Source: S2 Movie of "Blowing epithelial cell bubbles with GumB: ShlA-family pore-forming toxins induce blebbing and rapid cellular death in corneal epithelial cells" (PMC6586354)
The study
The authors ask how bacteria that cause contact lens-associated infections of the cornea affect the epithelial cells they meet. They expose cultured human corneal cells to wild-type and mutant bacteria and follow the cells by microscopy and viability assays.

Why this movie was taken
It is the live record of HCLE cells (a human corneal epithelial cell line, grown as a monolayer) exposed to wild-type Serratia marcescens strain K904, a contact lens-associated keratitis isolate, at 50 bacteria per cell (MOI = 50). Companion movies show mock-treated cells and cells with a mutant strain. Single greyscale panel; no fluorescent marker is mentioned for this movie. Live imaging used a Nikon Eclipse Ti with a 40X objective; the caption gives 400X viewing magnification. The printed clock runs from 00:00 to 03:00 (hours:minutes), with 19 frames, so about 10 min apart if evenly spaced. No scale bar is visible in the first or last frame.

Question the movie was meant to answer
Does the appearance of the corneal cells change during three hours with the bacteria and, if so, how and when?

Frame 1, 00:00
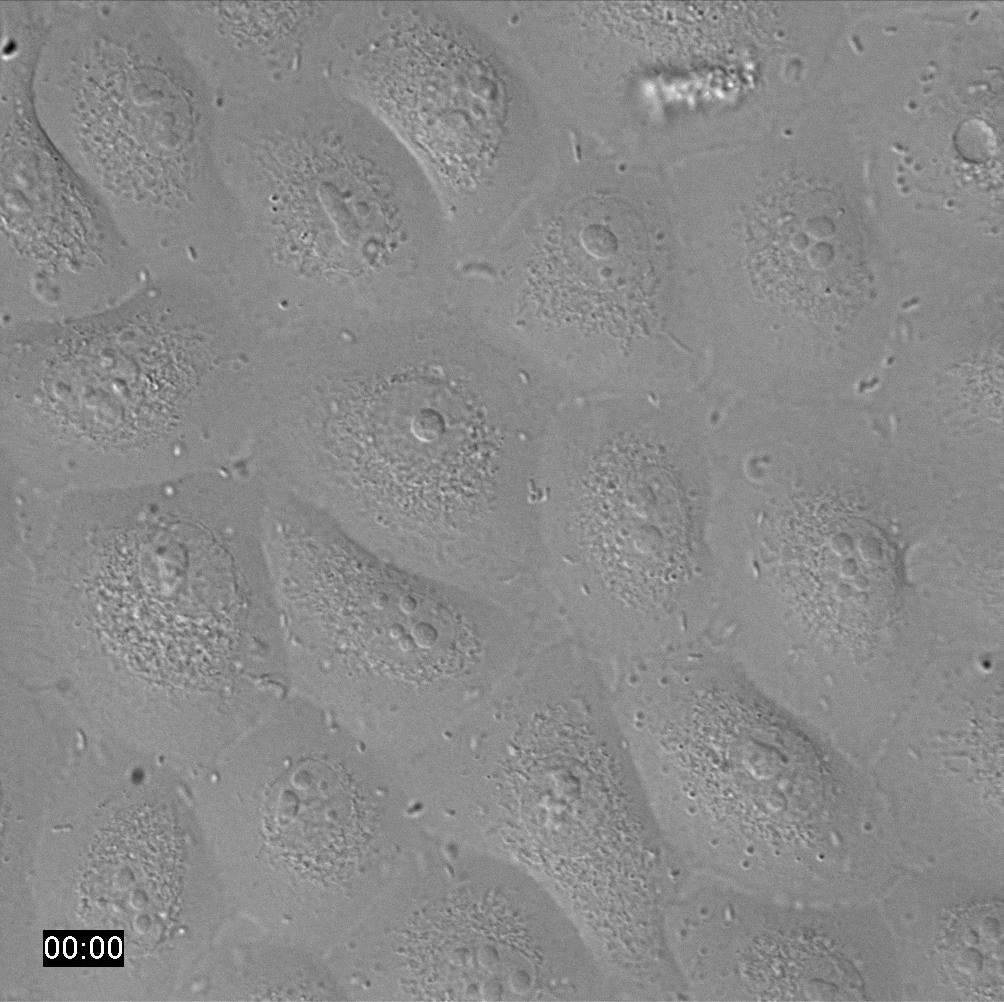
These human corneal epithelial cells form a living sheet that models the surface barrier of the eye, and here they face a keratitis isolate of Serratia marcescens. Each cell is spread flat and meets its neighbours along thin, faint borders. The nucleus holds one to several prominent round nucleoli, as expected of cells busy making ribosomes, and around it lies a granular zone, probably mitochondria and vesicles, that thins into a smooth outer cytoplasm. Refractive-index differences make the contrast, so membrane integrity and molecular signals are not reported directly.

The short rods scattered over and between the cells are most likely the bacteria, some in pairs or small groups. Far fewer than 50 per cell are in focus, so many are probably swimming or settling at other depths; a still cannot show which have attached. Serratia is known from other work to secrete proteases and a pore-forming cytolysin, so damage could come without invasion. The experiment asks whether the cells keep their shape and contacts under this exposure.

At this point they look largely intact: spread, with legible nuclei, and no obvious blebs or widespread rounding. A cell at the edge with sparse, coarse granules around one large round body looks different already, so not every abnormality need be bacterial. This is the baseline for later change.

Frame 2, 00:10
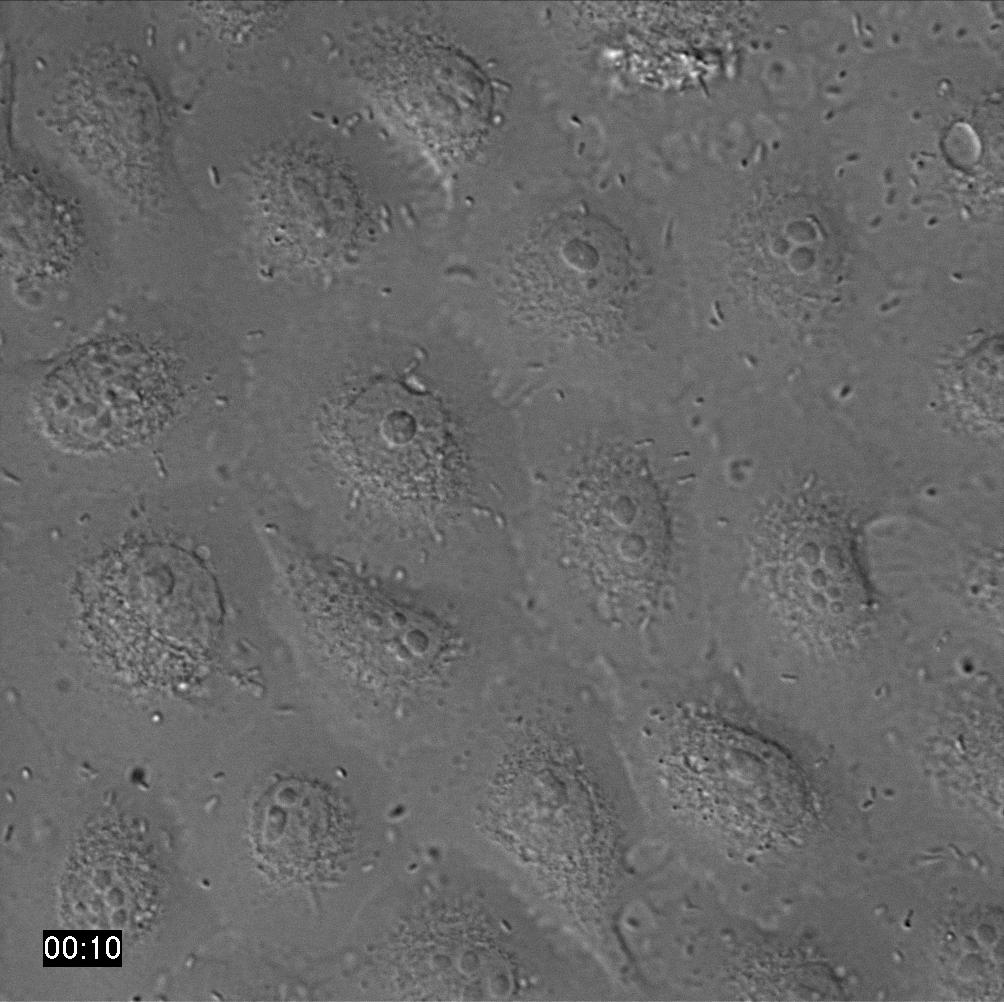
More bacteria have reached the plane of the cells, and the epithelial cells are starting to draw in, although they remain spread. Many more rods lie beside and over the cells, some paired. Ten minutes is too short for growth alone to explain this, so settling or swimming down is more likely, helped by a probable change in focus. Single frames still cannot separate attached bacteria from passing ones.

Retraction is clearest in one cell with several small nucleoli: its dark concave edge had only a small notch at 00:00, and the cleared crescent beside it is now about half as long again. In several others the granular zone sits tighter around the nucleus, one cell begins to narrow into a tail, and borders are harder to trace. Early contraction of the cytoskeleton or weakening contacts could do this; a higher focal plane would also hide thin edges, but it would not lengthen a crescent. This is still a local opening rather than general barrier loss. The common sideways shift of the cells is stage movement rather than migration.

Nucleoli remain distinct, and no cell has clearly blebbed or detached.

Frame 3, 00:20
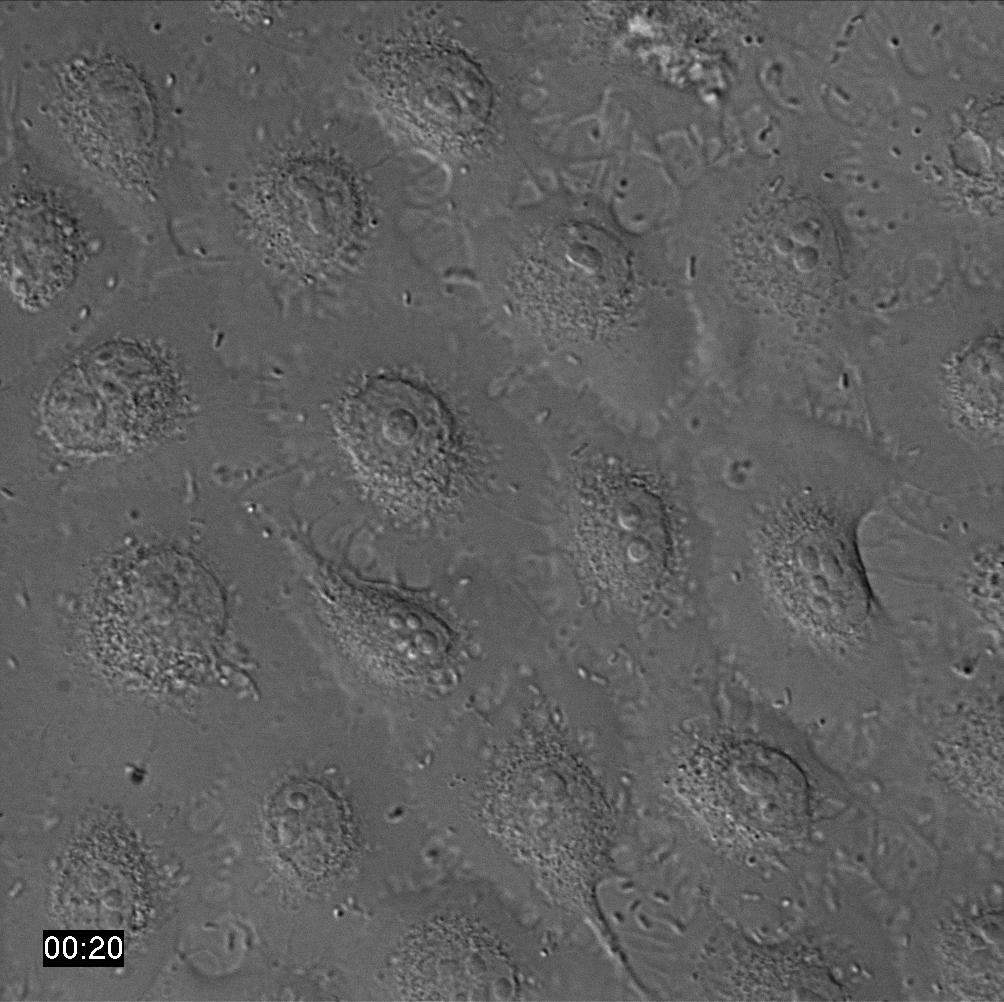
The retraction suspected at 00:10 now looks real in several cells: they are pulling in their thin margins while staying anchored at points. The cell with the dark concave edge has a deeper hollow, with fine strands running from it across the cleared space, most likely retraction fibres still held by adhesions. The elongated cell has sharpened and curved in along one side, and a cell below it has drawn its tail into a thin cord, with rods in the space beside it. Because delicate strands are now in focus, a higher focal plane no longer explains these changes, although focus still affects how many borders and fibres are visible.

Concave edges between fixed points suggest actomyosin tension exceeding weakened contacts. Secreted protease or cytolysin could cause this, but ordinary cell motility could too, so the mock-treated movie matters. The thin rounded outlines between cells may be ruffles or small gaps in the sheet. Most cells remain spread with clear nucleoli, and I see no definite bleb.

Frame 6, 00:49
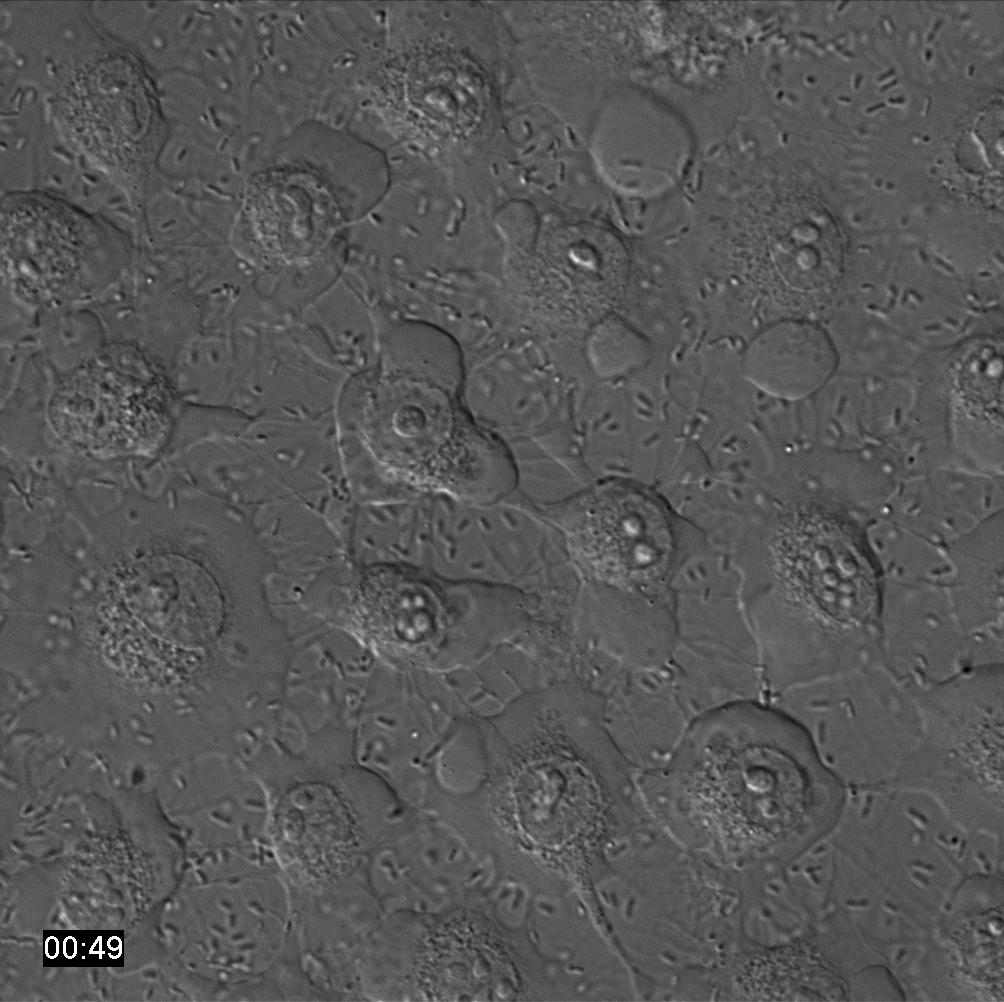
The sheet is coming apart, and the cells have begun to bleb. By 00:30 rounded openings bordered the thin cell margins at many sites; by 00:40 they had merged into broad spaces crossed by taut strands, so the rounded outlines I left open at 00:20 were probably early gaps rather than ruffles. Ordinary motility is unlikely: cells in the mock movie ruffle and crawl but open no such gaps and do not bleb. Adhesions still hold, since cells stay tethered by retraction fibres. In other cells, Serratia's ShlA pores let in calcium, which triggers cadherin cleavage and retraction (PMC5584975); this movie identifies no toxin.

Blebbing largely follows: a few domes show by 00:40, and by 00:49 many cells carry large, smooth, organelle-free bulges. Probably the membrane has come off the actin cortex and contractile pressure, or water entering through pores, fills it with fluid cytosol.

The nuclei respond too. Since 00:20 the nucleoli have become smaller and much more refractile, and in the two- and five-nucleolus cells they have drawn closer together, so the nucleus has probably compacted or rounded as its cell pulled in. None fragments. Rods have multiplied in the gaps through settling, growth or both. One broad cell remains well spread, so the response is uneven; blebbing alone does not show death.

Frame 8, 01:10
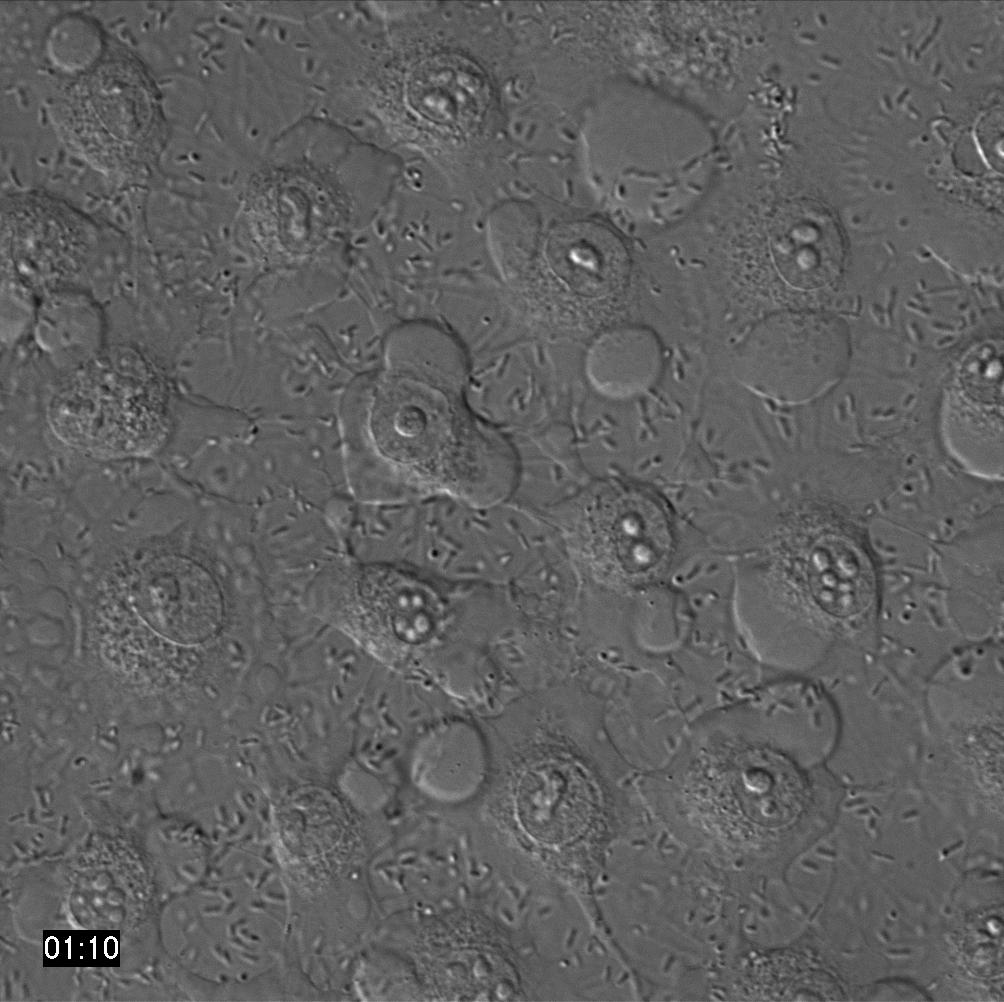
The cells have passed from pulling apart to ballooning: nuclei and cell bodies stay nearly in place while many blebs keep enlarging. In other cells, ordinary blebs usually retract within a minute or two as the cortex rebuilds. Ten-minute sampling could miss such cycling, but several domes persist at the same sites and grow through 01:00 to 01:10, suggesting failed cortical repair and continuing fluid entry. That shifts me toward osmotic swelling over contraction alone; a membrane pore would fit but is not shown.

Not every bulge simply expands. One cell replaces a broad, flat bulge with a narrow bleb, and another's large lobe becomes wrinkled, perhaps from partial deflation. The broad, well-spread cell, spared at 00:49, now has small vesicles around its fading margin, so it is probably being affected too.

Some taut strands have disappeared, suggesting lost tethers or tension. Nuclear outlines remain clear without obvious shrinkage or fragmentation, which gives no support for classic apoptosis yet; membrane permeability remains unknown.

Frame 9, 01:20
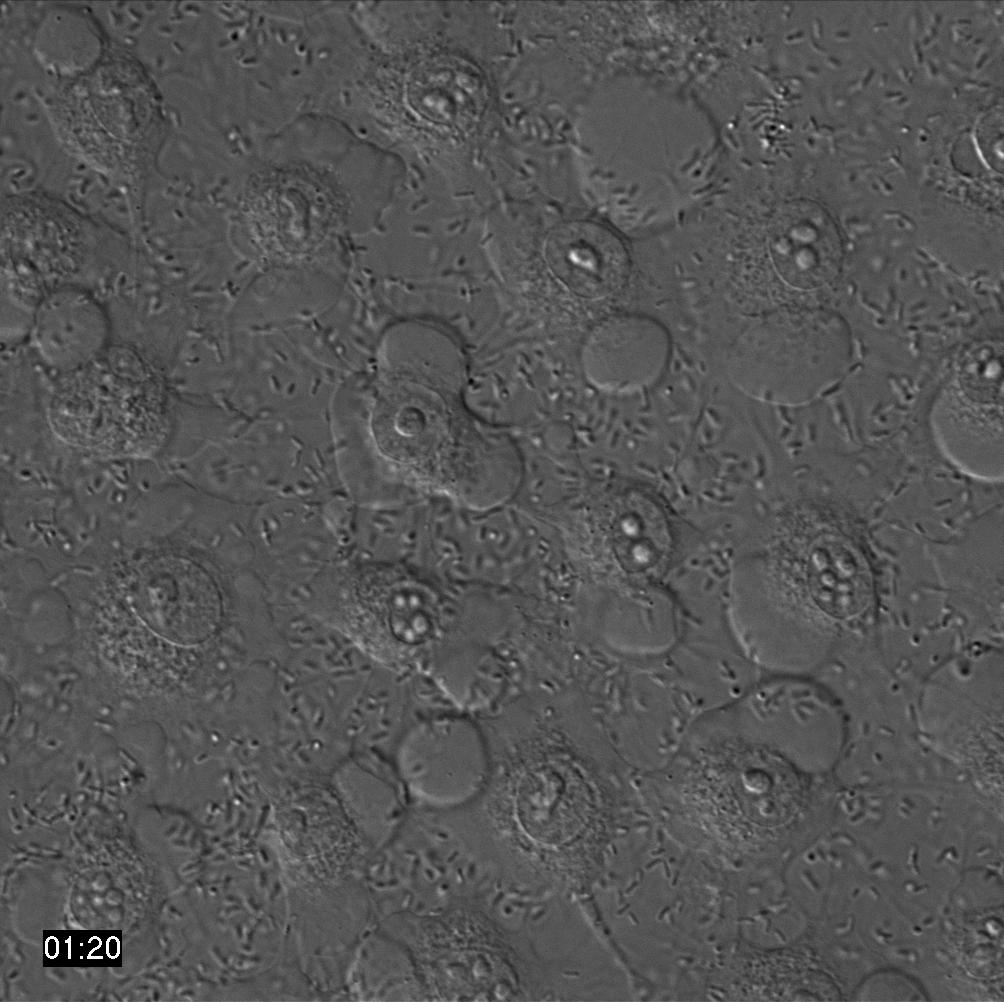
The cells keep swelling, with new volume going mainly into existing blebs rather than into new ones. Several round domes widen modestly, and the narrow bleb on the cell with two bright nucleoli has become a broad dome at the same site. Probably the cortex there is still detached or weak, so incoming fluid expands the membrane where it resists least. Membrane supply and remaining cortical attachments may set how far each dome can grow.

Expansion is not universal: in the upper cell with one bright, irregular nucleolus, the upper contour of the side bleb fades while its outer flank stays traceable. Slight flattening or a change of focus is likelier than membrane failure, and the dome on the cell's other side is still growing.

The broad, late-affected cell now has larger, fewer bulges near its margin: two small neighbouring vesicles have given way to one larger one, probably by merging. Rods look denser in places, consistent with growth or settling. Nuclei keep their size and distinct nucleoli over this interval, so the new damage shows mainly at the cell surface and periphery, without visible nuclear collapse.

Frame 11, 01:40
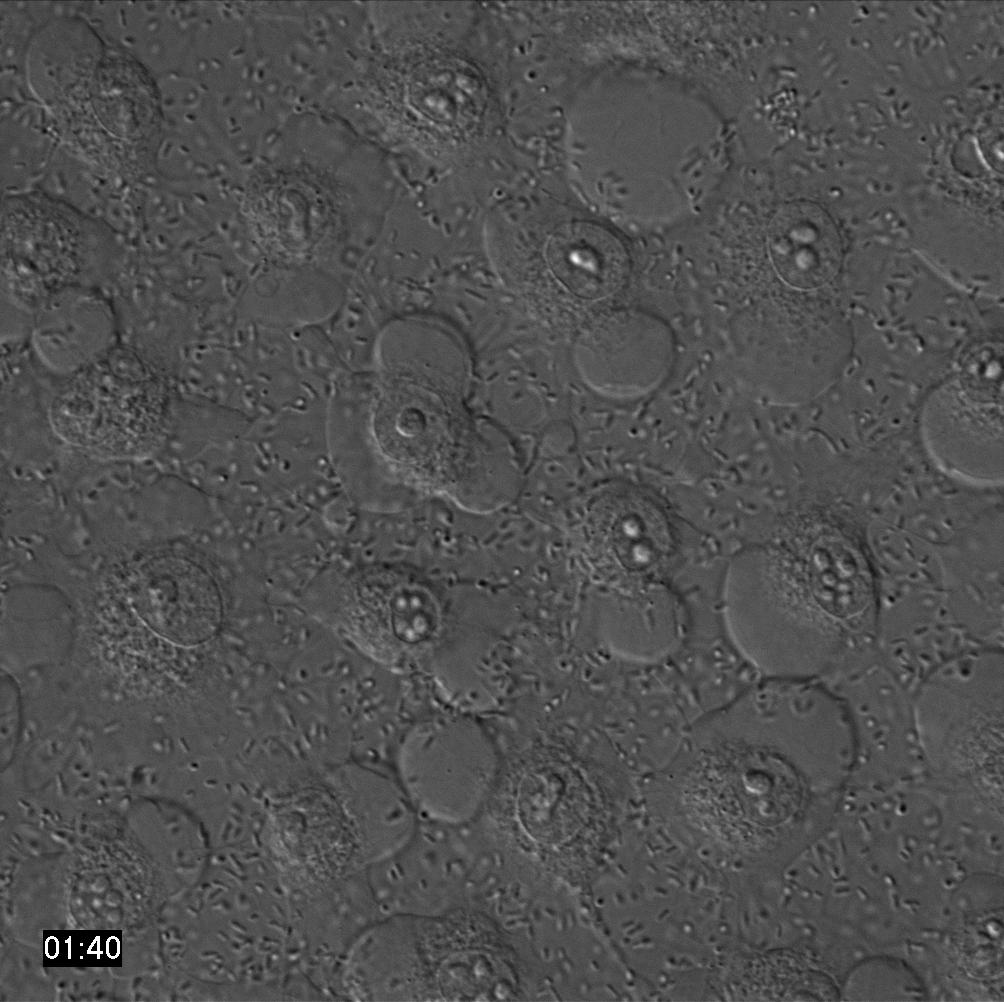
The cells are still taking up volume into their blebs, and the late-affected broad cell has now joined them: the vesicle beside it has become a wide, smooth dome, while some smaller ones nearby are no longer visible, perhaps merged or reabsorbed. The lower-left cell turns a small side bulge into a distinct dome, and older blebs widen steadily. This gradual filling fits continuing water entry against a weak cortex better than brief contractile bursts.

One bleb has also begun to join its cell. In the upper-left cell the round bleb stood off on a neck at 01:20; by 01:30 the boundary across its base has opened and granules lie at its mouth, and by 01:40 bleb and body share much of one flank. Probably the cortex at the neck has peeled or given way, so the bleb is becoming part of the cell rather than pinching off. This cell's trailing cord is now faint, but focus could hide it, so I do not count it as released. Elsewhere an angular bleb has rounded up as dark strands across its edge faded, perhaps because tethers let go.

The side bleb of the cell with one bright, irregular nucleolus is clearly outlined again. Rods crowd the gaps. Nuclei keep their outlines and nucleoli stay compact and bright. Blebs that keep expanding argue against gross rupture there, though small pores could still leak.

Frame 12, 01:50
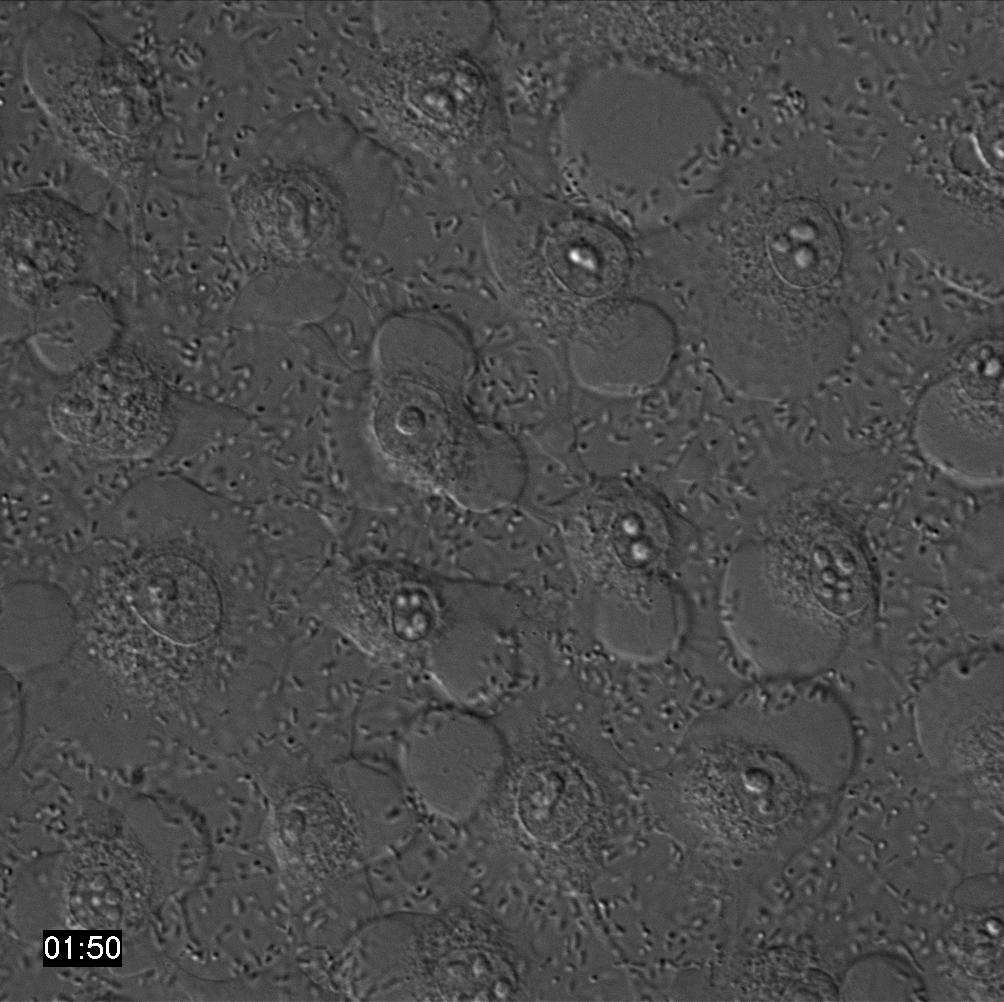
The cells have slowed their ballooning: most large domes now hold nearly the same size, while membrane around them is still rearranging. In the upper-left cell, whose bleb neck had opened by 01:30, the last notch along the flank smooths out, so dome and body share one margin; its trailing cord is clear, so the cell is still anchored there. The two-lobed central cell has rounded the edge of its side bleb, and the broad, late-affected cell shows a clearer dome, so fluid entry probably continues there. In the others, stretched membrane or remaining cortical attachments may be limiting expansion.

Between the central cells, thin rounded outlines have appeared or widened, and one now encloses a cluster of rods. These could be very thin blebs or openings in residual cell margins; rods above, below or inside would look alike, so this does not show invasion. Rods also line several bleb edges, possibly attached or merely trapped. Nuclei and nucleoli remain distinct, with no widespread collapse of the blebs.

